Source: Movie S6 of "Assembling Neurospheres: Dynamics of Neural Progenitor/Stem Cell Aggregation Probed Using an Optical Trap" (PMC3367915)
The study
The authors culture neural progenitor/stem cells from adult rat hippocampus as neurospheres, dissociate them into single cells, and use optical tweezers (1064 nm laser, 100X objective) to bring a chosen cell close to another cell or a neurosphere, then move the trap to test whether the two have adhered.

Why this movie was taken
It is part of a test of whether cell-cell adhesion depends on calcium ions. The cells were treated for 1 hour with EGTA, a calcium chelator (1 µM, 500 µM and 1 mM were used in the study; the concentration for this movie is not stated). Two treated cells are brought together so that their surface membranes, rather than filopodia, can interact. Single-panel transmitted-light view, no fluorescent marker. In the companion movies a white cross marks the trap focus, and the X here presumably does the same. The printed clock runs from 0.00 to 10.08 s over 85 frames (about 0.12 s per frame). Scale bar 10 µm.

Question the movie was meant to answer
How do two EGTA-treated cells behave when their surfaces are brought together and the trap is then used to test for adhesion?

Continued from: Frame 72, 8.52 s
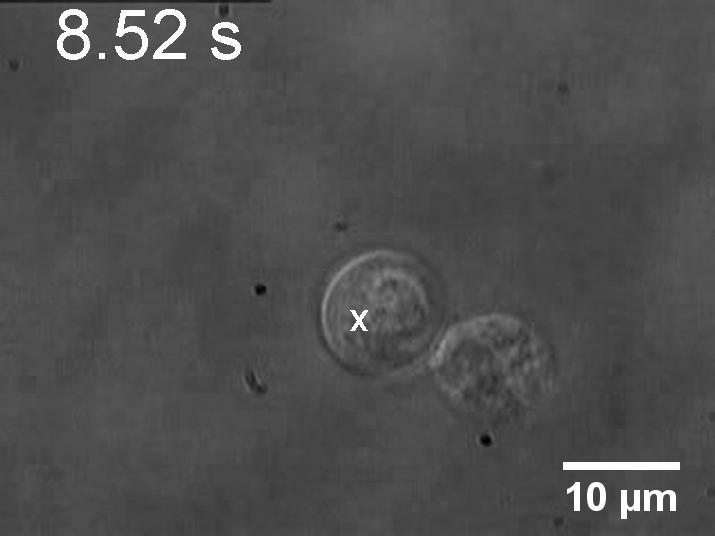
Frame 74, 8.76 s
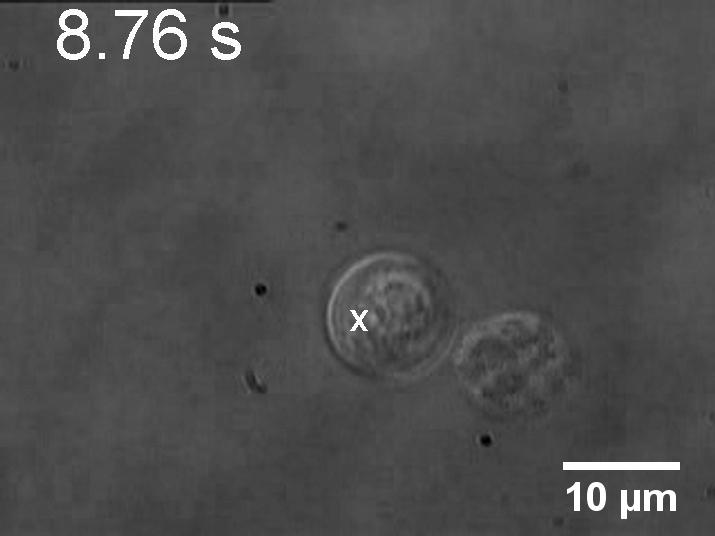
The progenitors' surfaces are probably coming apart, the first sign that little or no adhesion formed despite about 6 s of apparent contact. The smooth cell shifts roughly 0.5 µm and nearly stops in the second half, while the granular cell carries on about 1.6 µm. Their centres go from about 10 to 11 µm apart. The band where their rims merged gives way to two separate outlines with at most a sliver of medium between them, though the partner's soft focus blurs that edge.

This differential motion strengthens the case for recapture: the trap probably restrains the smooth cell from about 2.5 µm off its centre while the stage carries its partner away. The smooth cell has also regained the bright trailing rim and faint outer arc it showed when trapped at the start, as if the trap had returned it to the same height.

The granular cell moves with the sample, so the load on any bond is set by the trap's hold on the smooth cell, not by the partner's drag. That hold is probably a few piconewtons or somewhat more, since the trap lost this cell during the fast approach. A bond stronger than that should have pulled the smooth cell out again. Neither cortex stretches and no tether is resolved. Loss of calcium-dependent cadherin binding would fit, but the small, brief contact could also explain weak bonding.

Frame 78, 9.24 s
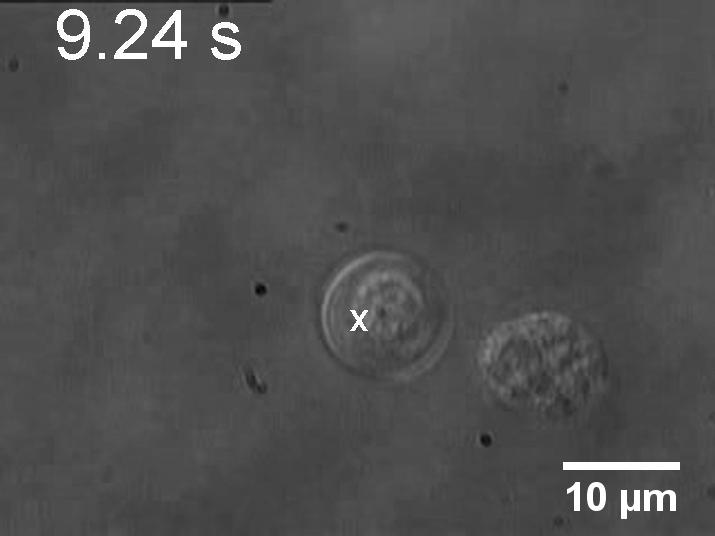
The two EGTA-treated progenitors are now clearly apart, so no lasting adhesion held them after about 6 s of apparent contact. The granular cell moves off by about 2.5 µm, slowing from roughly 7 to 3–5 µm/s, and the sliver of medium widens steadily to about 3 µm.

The smooth cell instead slips back about 0.4 µm toward the X. This opposite motion is the strongest evidence yet that the trap has recaptured it: as the imposed motion eases, drag falls and the trap can draw the cell inward.

The departing cell keeps pace with the out-of-focus speck, so the stage carries it whether or not it is bonded. The informative cell is the smooth one: a bond strong enough to beat the trap would have dragged it along, yet it moves the other way. Single N-cadherin bonds between living fibroblasts break at a median of about 45–50 pN after 2 s of firmer contact, and such events largely disappear in EGTA (PMC8190030), so few if any bonds of that kind are likely here. Neither cortex stretches or abruptly recoils, and no tether is resolved. Lost cadherin binding would fit, but without a matched untreated pair, brief or poorly matched contact remains possible.

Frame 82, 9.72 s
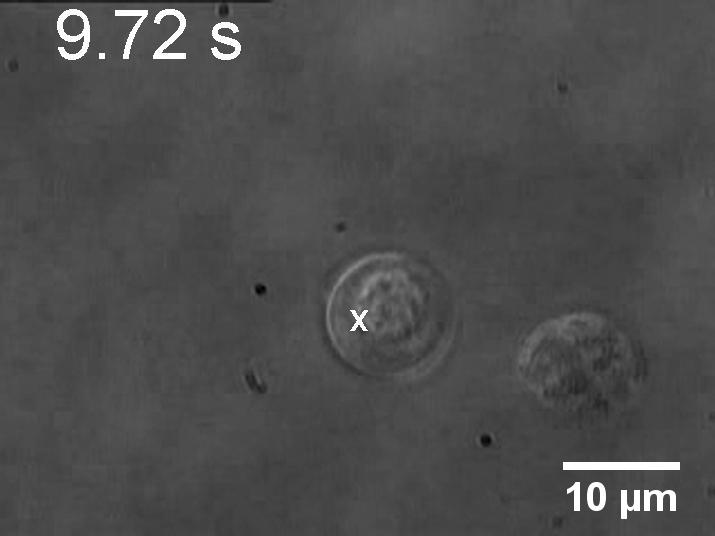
The separation is now complete and still growing, so EGTA-treated membranes that were apposed for about 6 s kept no link strong enough to drag the smooth progenitor from the trap. The granular progenitor moves another 3.3 µm or so away with the sample, speeding up unevenly from about 4 to 10 µm/s, and the gap roughly doubles to about 6 µm. Its granules change contrast as it goes, probably because it tilts or leaves focus.

The smooth progenitor moves only about 0.3–0.4 µm the same way, mostly late, as its partner speeds up. Last time it slipped back toward the X as the motion eased, so this reversible response is what a cell held elastically by the trap should show when drag rises to about 1 pN, strengthening the case for recapture.

A membrane tether too thin to resolve could also tug the smooth cell outward, but the cell shifts in step with the stage speed rather than steadily with the growing distance, so drag is the simpler cause. Both cells stay rounded, with no trailing membrane. Lost cadherin binding remains a fitting but unproven cause.

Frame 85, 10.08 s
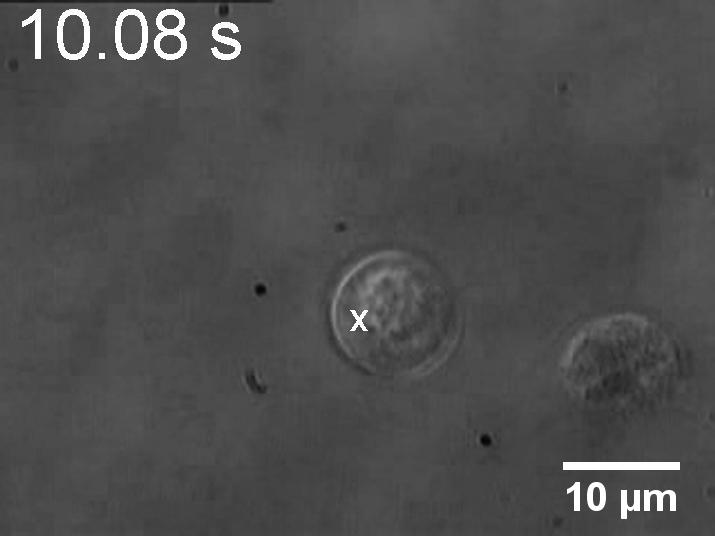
The progenitors finish fully separated: the pair fails to hold together after about 6 s of apparent contact. The granular cell moves about 3.7 µm further away with the out-of-focus speck, at roughly 8–13 µm/s, and the gap widens from about 6 to 9 µm with no tether resolved.

The smooth cell shifts only about 0.4 µm the same way and stays round. That fits a trap holding it elastically against about 1 pN of drag. However, the X now lies nearly 3 µm off its centre, so the hold may be marginal. A bond can no longer plausibly be coupling them, yet the granular cell keeps pace with the speck as closely as before, so their earlier shared travel is best explained by stage motion.

Losing calcium-dependent cadherin binding while leaving too few calcium-independent bonds would explain this parting. One pair, brief light contact, unknown EGTA dose and no matched untreated comparison leave that cause unproven.

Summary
Neural progenitors rebuild neurospheres by binding one another through calcium-dependent cadherins and calcium-independent molecules such as NCAM (known from other work); EGTA should weaken the first route. Here two rounded cells begin about 6 µm apart. The trap holds the smooth cell while the stage carries the granular partner toward it from about 1 s, and their surfaces appear to meet at 2.40–2.76 s, when the smooth cell leaves the trap. They stay apposed for about 6 s, drifting, reversing and then travelling about 10 µm back together (6.96–8.28 s), with both cortices still rounded. A faint out-of-focus speck moves with the granular cell before, during and after contact, so the stage drives this travel and the partner probably rests on or is attached to the coverslip. Once the smooth cell re-enters the trap, it stops while its partner continues. The surfaces part around 8.5–8.8 s, and the gap reaches about 9 µm by 10.08 s. The load on the junction is therefore set by the trap, probably a few piconewtons or somewhat more, not by the partner's drag.

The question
The two EGTA-treated cells come into apparent surface contact, stay side by side for about 6 s, then separate completely without a resolved tether or stretched membrane. So no adhesion strong enough to pull the smooth cell from the trap survived. Contact is clearest at 2.76–6.96 s; parting appears at 8.52–8.76 s and is unmistakable from 9.24 to 10.08 s. In the companion movie of a pair that adheres (Movie S2, no EGTA stated), the cells stay joined to the end, from about 2.3 to 15.8 s, and the trapped cell is drawn into a pear shape pointing at the contact; neither happens here. In living fibroblasts, 2 s of firmer contact gives cadherin bonds that break at about 45–50 pN and are largely lost in EGTA (PMC8190030). The movie answers the behavioural question clearly but the calcium question only partly: with one pair, brief light contact, an unstated EGTA dose and no matched control, cadherin loss is not proven, and a weak bond broken during the pull remains possible.

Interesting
1. The partner is granular and irregular throughout, while the other cell is smooth. It could be stressed, dying or a different progenitor state, which might itself reduce adhesion. The difference is clear, its meaning uncertain. Viability dye and annexin V, then nestin and lineage-marker staining of tested pairs, would help.

2. Neither cortex clearly spreads at the contact in 6 s. Cortical tension may outweigh the little adhesion available, though 6 s may simply be too short. I am fairly confident about the roundness, less about the cause. Mild blebbistatin treatment, longer contacts and calcium add-back could separate these explanations.

3. The cells keep nearly constant spacing through a drift reversal and a fast return, yet separate once the trap holds the smooth cell. The sample speck makes shared transport by the stage the best explanation, so side-by-side travel alone is not proof of adhesion in this assay. A weak, calcium-independent link that breaks under load is still possible. Repeating the pull at known trap stiffness, with NCAM blockade and with a free cell beside the pair as a transport control, would test it.

